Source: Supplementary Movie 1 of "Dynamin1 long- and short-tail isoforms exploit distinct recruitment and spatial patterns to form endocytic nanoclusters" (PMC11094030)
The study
The authors use TIRF and single-molecule imaging in PC12 neurosecretory cells, mouse neurons and fibroblasts to study how short- and long-tail isoforms of dynamin-1, a GTPase that helps cut endocytic vesicles from the membrane, behave at the plasma membrane at rest and after stimulation.

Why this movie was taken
It belongs to the basic description of one short-tail isoform. A live PC12 cell overexpressing Dyn1bb-GFP is filmed by TIRF at 37 °C, so the grey-scale signal is GFP-tagged dynamin at or very near the membrane against the coverslip. The cell is stimulated with 2 mM barium, which triggers exocytosis and compensatory endocytosis. Single panel, one channel. The printed clock runs from 53 s to 153 s; its zero point is not stated, and the exact moment of barium addition is not marked. Acquisition was at 50 Hz, but many frames in the file are repeats. No scale bar is visible.

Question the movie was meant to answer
Does the Dyn1bb-GFP signal at the membrane change over time in a stimulated cell, and if so, how, when and where?

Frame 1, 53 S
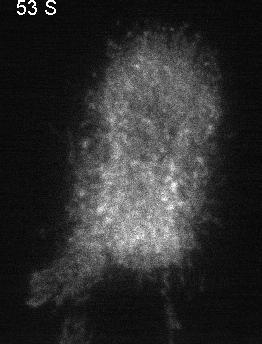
Dynamin-1 is a GTPase that moves between the cytosol and the inner face of the plasma membrane, where it binds phosphoinositides and is recruited by SH3-domain partners. In other work it assembles into helical collars around the necks of budding vesicles, and GTP hydrolysis drives the constriction that helps cut them free. In neurosecretory cells this retrieves membrane added by exocytosis. Barium enters through calcium channels, depolarises the cell and partly substitutes for calcium in triggering secretion, so the experiment asks whether the short-tail isoform Dyn1bb redistributes at the membrane as endocytic demand rises.

At 53 s this PC12 cell holds most of its Dyn1bb-GFP as a diffuse haze across its adherent footprint and into its processes, probably a mixture of loosely membrane-bound and nearby cytosolic protein, raised by overexpression. Modest, poorly separated puncta stand above it, the clearest along one flank of the cell body's lower half; these are candidate endocytic sites, though one frame cannot show whether they are assembling, stable or releasing dynamin. The haze is stronger toward the process-bearing end, which could mean more dynamin or simply closer adhesion within the TIRF field. Since barium addition is unmarked, I cannot call this a resting state, only a largely dispersed starting point.

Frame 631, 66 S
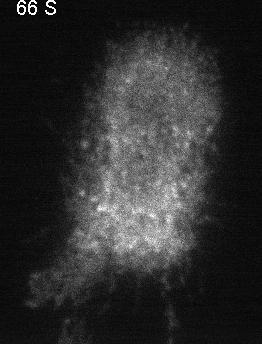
Dyn1bb is still largely dispersed, but its signal creeps up: by 66 s the haze is roughly 8% brighter at the process-bearing end, about half that at the far end, and 10 to 15% brighter in the broad process. Thin protrusions also lengthen into the gap between the processes, so the creep could be slow recruitment or membrane spreading onto the glass. The puncta differ in persistence. The cluster I singled out along one flank of the lower cell body stays distinct until about 57 s, then sinks into the haze by 59 to 61 s. A spot on the opposite flank and a fainter one near that same edge recur at nearly the same places through 66 s.

The fading cluster fits dynamin leaving sites within seconds. In unstimulated PC12 cells, dynamin-1 at disappearing clathrin spots decays with time constants near 1 and 17 s (PMC2409078), but cargo was not imaged here, so disassembly without fission or movement out of the TIRF field is equally possible. The recurring spots are probably longer-lived assemblies or sites reused by successive events. Many other specks change from one sampled moment to the next and cannot be told from noise, so a barium response is not yet evident.

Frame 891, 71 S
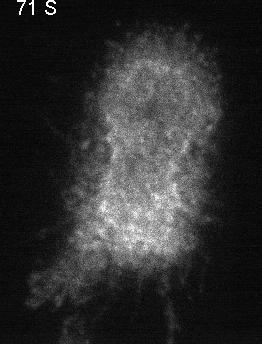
Dyn1bb still cycles through small, short-lived assemblies while the membrane signal rises only a few percent, about equally at both ends of the cell body. On the flank nearest the broad process, a compact punctum stays bright until about 68 s, weakens by 69 s, and signal returns close by at 70 s before broadening into a patch at 71 s. Its smaller outer neighbour also fades after 68 s. This fits assemblies dispersing while new ones form nearby, but focus or local membrane height could contribute, and no cargo reports scission. Farther up the same side, an isolated spot persists throughout, so lifetimes remain mixed.

By 70 to 71 s Dyn1bb outlines both sides of the cell body's waist more continuously, and a curved line appears around the far end, set slightly inside the cell edge. Together they trace a contour just inside the dimmer margin. The waist ridges were already partly present, so the lines probably follow membrane folds or the border of closely adherent membrane rather than new recruitment, although rows of unresolved puncta would look the same. The end bearing the processes remains richest in signal, and the small general brightening is not convincing as a barium response.

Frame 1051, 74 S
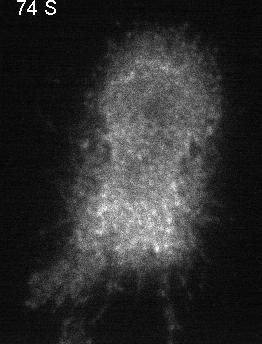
Dyn1bb is still turning over locally rather than building up across the membrane, but at the process-bearing end the signal becomes somewhat more granular, with small puncta easier to pick out from the haze by 73 to 74 s. That could be early clustering of dispersed dynamin, though the change is close to the frame-to-frame flicker and slight refocusing could mimic it.

The patch on the flank nearest the broad process stays bright and extends along that edge through 72 s, then breaks into smaller, weaker spots. On the opposite flank, the upper punctum of a short row keeps its position throughout while a lower one dips at about 73 s and returns, so some assemblies, or repeatedly used sites, outlast their neighbours by seconds. Near the cell's base, a spot that is barely visible at 71 s brightens steadily to become compact and distinct by 74 s, consistent with dynamin assembling at one site over two to three seconds.

The waist ridges soften, especially above these puncta, so they are less fixed than I suggested: shifting membrane height or dynamin loss could both contribute. A definite barium response is still not evident.

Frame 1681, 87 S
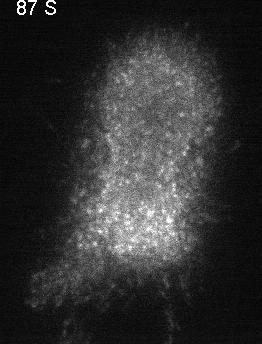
Dyn1bb looks as if it switches from haze to discrete clusters, but the switch is mainly a change of focus. Between about 81.8 and 82.4 s puncta sharpen over the whole cell at once, and the thin process narrows in the same moment, which dynamin assembly would not do. Sharpness had drifted down from 73 s before this jump. The sharp images, blurred to match the earlier ones, are no more granular than those before 82 s. Most of these clusters were therefore probably present earlier as unresolved haze, and the waist and far-end lines resolve partly into rows of puncta.

What the system itself does is slower. Average signal at the process-bearing end rises smoothly through the focus change, by roughly 6% from 74 to 87 s, while the waist and far end stay nearly level and the broad process does not dim. This fits gradual net recruitment from the cytosol at that end, though closer adhesion would look similar. Fine protrusions and thin membrane also keep filling the gap between the processes, so this end of the cell is spreading on the glass.

With puncta now resolved, a bright assembly on the lower flank recurs from 82 to 87 s while others change, suggesting mixed lifetimes. Neither barium addition nor scission is marked.

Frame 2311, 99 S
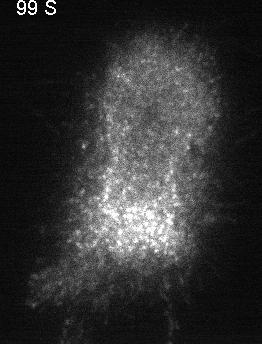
Dyn1bb now accumulates regionally at the process-bearing end of the cell body. Puncta crowd there through 91 s, and from about 95 s both the puncta and the signal between them brighten faster, giving a gain of roughly 11% by 99 s over 87 s. Focus is steady over this interval, so the added puncta are real. Meanwhile the far end dims very slightly, and the broad process stays about level.

Condensation of local haze alone cannot explain this gain, because the average signal rises. Cytosolic dynamin is probably being captured at an endocytically active zone, perhaps partly at the far end's expense. The thin membrane between the processes continues to fill in, however, so spreading and closer adhesion of this end could also raise its TIRF signal.

Individual assemblies still turn over. One punctum at the base brightens from about 88 s, peaks at 91 s and has faded by 95 s, a life of several seconds. By contrast, the bright lower-flank punctum recurs at nearly the same place to at least 97 s, so it is long-lived or marks a reused site. Supply therefore probably outpaces loss here. The waist ridges appear as beaded rows, suggesting dynamin also clusters along those contours.

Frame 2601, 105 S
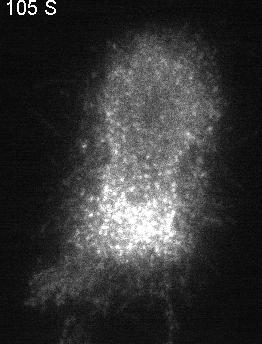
Dyn1bb continues to accumulate at the process-bearing end, and the dense zone spreads toward the waist. At 99 s its puncta were still mostly separable. From 101 to 105 s they merge into near-continuous bright patches, first along the lateral edges and then across the centre, though display saturation now hides individual turnover there.

The far end holds level and the broad process gains only slightly while this zone brightens, which weakens my suggestion that the far end supplies it. Recruitment from deeper cytosol is more likely, with dynamin arriving faster than it leaves. Stalled, undissociated assemblies could give the same build-up, as could the membrane settling closer to the glass.

From about 102 s a small, rounded, dimmer pocket persists at the zone's waistward border as puncta fill in around it. It is probably membrane lifted off the coverslip or displaced by an organelle, but local absence of dynamin is possible. The isolated flank spot flares and becomes more compact between about 100 and 102 s, then falls back, so dynamin can assemble transiently outside the zone, although sustained gain remains regional.

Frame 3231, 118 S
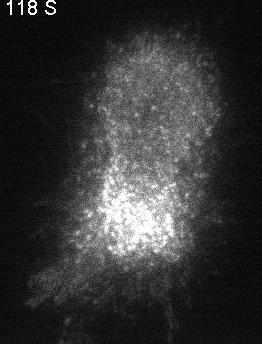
Dyn1bb keeps accumulating at the process-bearing end, and the gain now moves into its waistward part. After little change to 107 s, puncta fill in first along the flank nearest the broad process, to about 111 s, and reach toward the waist along the existing beaded ridge. From 111 to 118 s that flank changes little while the centre and opposite flank catch up, so the zone becomes fuller rather than one-sided. The already dense core gains little after 113 s, where display saturation could hide more, but less saturated parts nearer the waist still brighten to 118 s, so recruitment has not stopped.

The far end gains only a few percent and the broad process stays level, consistent with local capture of cytosolic dynamin at endocytic sites. By 118 s the zone ends abruptly along the ridge, with only scattered puncta in the thinner margin outside; that margin brightens briefly around 113 to 114 s and then falls back. The membrane contour probably helps define where dynamin collects, though closer contact with the glass remains possible.

The dim pocket loses its rounded outline after about 107 s as puncta encroach, so it was a transient gap, probably lifted membrane that settled or gained dynamin. The isolated flank spot weakens after its flare.

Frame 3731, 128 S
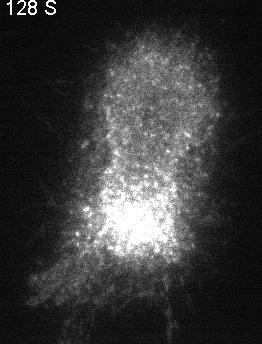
Dyn1bb accumulation at the process-bearing end continues from 118 to 128 s. The core's average signal edges up to 123 s and rises faster from about 126 s, until few gaps separate its puncta at 128 s. No real loss interrupts this: the brief crispness at 121 to 123 s comes with slightly sharper focus, not a fall in signal. Dynamin is probably still arriving faster than it leaves, although saturation hides turnover in the core and slower disassembly would look the same.

The zone also becomes less lopsided. Its waistward centre and the flank away from the broad process gain while the near flank stays level, giving both sides a sharp boundary. That fits a membrane domain limiting where dynamin collects, or the edge of closely adherent membrane. Just outside, a cluster in the thin margin recurs throughout and the margin as a whole brightens from 124 s, so recruitment is not strictly confined.

The response is also a little broader than before: the waist gains about 7% and the far end and broad process roughly 5%, small in absolute terms beside the dense zone. A thin sheet of membrane now bridges much of the gap between the processes, so spreading continues at this end. The isolated flank spot is distinct again at 128 s, supporting a repeatedly used site.

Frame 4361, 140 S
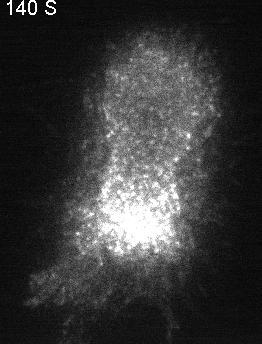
Dyn1bb accumulation levels off at the process-bearing end: the dense zone keeps its high level and boundaries from 128 to 140 s, with only brief dips and recoveries in how completely it fills in. The gain I reported at 128 s therefore did not continue at the same pace. The less saturated waistward part and thin margin level off too, so recruitment and loss are probably close to balance, although saturation in the core would hide slow gain or stalled, long-lived assemblies there.

Turnover is still visible where puncta remain separable. In the waistward part they rearrange between sampled moments without net spread, and the bright cluster in the thin margin weakens from about 130 to 134 s and recovers by 138 s. The isolated flank spot fades after 128 s. By contrast, one punctum on each waist ridge recurs at nearly the same place for most of the interval, fitting long-lived assemblies or reused sites on a membrane contour.

The far end holds level and the broad process shows only a brief rise around 134 to 136 s, so the response is sustained and still strongest at one end; scission itself is not reported.

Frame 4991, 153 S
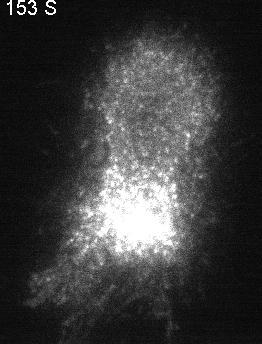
Dyn1bb accumulation resumes at the process-bearing end, so the levelling-off I described at 140 s was a pause, not a lasting balance. The core creeps up again from about 141 s, and from about 144 to 145 s puncta multiply in the thin margin toward the base of the broad process, joining the dense zone by 153 s. The core fills in more broadly over the same period. The opposite flank keeps its sharp edge and does not gain, so the boundary is now porous on one side only. The broad process also brightens, most near its base. Dynamin is probably still being captured faster than it is released, now at more membrane sites; saturation, slower disassembly or the margin settling closer to the glass could contribute.

One waist-ridge punctum stays in place throughout, while its lower neighbour on the same ridge fades, so lifetimes remain mixed. The far end gains almost nothing. Over the movie, then, Dyn1bb rises slowly everywhere at first, then accumulates regionally in uneven steps from about 95 s, while the same end of the cell spreads thin membrane between its processes. This is consistent with barium-driven endocytic demand, though neither barium's timing nor scission is reported.

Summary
Dynamin-1 exchanges between cytosol and plasma membrane. In other work it assembles around the necks of endocytic vesicles and helps cut them free. In this PC12 cell, Dyn1bb-GFP begins at 53 s as a haze with modest puncta and a bias toward the process-bearing end. To about 80 s, assemblies come and go over seconds while the signal creeps up by roughly 10% across most of the cell body and nearer 20% in the broad process. At 82 s puncta suddenly become distinct everywhere, but this is mainly a focus change. From about 95 s accumulation speeds up at the process-bearing end, and puncta merge into near-continuous patches by 105 s. Gain slows, pauses from 128 to about 141 s, then resumes, spreading into the margin near the broad process by 153 s. Throughout, thin protrusions and then a sheet of membrane fill the gap between the processes at this same end. Probably barium-driven secretion raises endocytic demand and dynamin arrives from the cytosol faster than it leaves, although slower release or closer adhesion would look similar.

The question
Yes: Dyn1bb-GFP at the membrane changes in amount and distribution. By 153 s the signal has risen by at least 60% in the dense zone, where saturation hides more, by about 55% in the margin toward the broad process, a third to a half in that process, nearly 30% at the waist and slightly under 20% at the far end; the opposite margin hardly changes. The absolute gain is concentrated at the process-bearing end and continues at steady focus after 82 s, so defocus does not explain it. The apparent change of form from haze to clusters at 82 s is not evidence of assembly: the thin process sharpens at the same moment, and matched blurring removes the difference. After that, puncta do multiply gradually, also toward the far end. When and where are clear for this cell, cause only partly: barium addition is unmarked, there is no unstimulated control or membrane marker, and scission is not reported.

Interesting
1. The end that accumulates dynamin was already richer at 53 s and spreads thin membrane between its processes during the movie. Exocytosis could add the membrane that both spreads and calls for retrieval, or spreading could simply bring this end closer to the glass. The coincidence is clear, its cause uncertain. Imaging Dyn1bb with a membrane marker and an exocytosis reporter such as VAMP2-pHluorin would separate these.

2. Average signal rises slowly before 95 s and about three times faster from 95 to 105 s. This could be the shift from a small cell-wide rise to local capture at new endocytic sites. I am fairly sure of the acceleration, less of the mechanism. Timed barium addition, photoactivation of the cytosolic pool and single-molecule tracking would test it.

3. Early on, Dyn1bb forms lines along the waist and around the far end (71 to 80 s); at better focus these resolve partly into beaded rows. Later the dense zone keeps a sharp edge on one flank while puncta spread into the margin on the other (153 s). Cortical actin or adhesions may limit where dynamin collects; this is a guess. Actin and paxillin co-imaging, with mild latrunculin treatment, could test it.

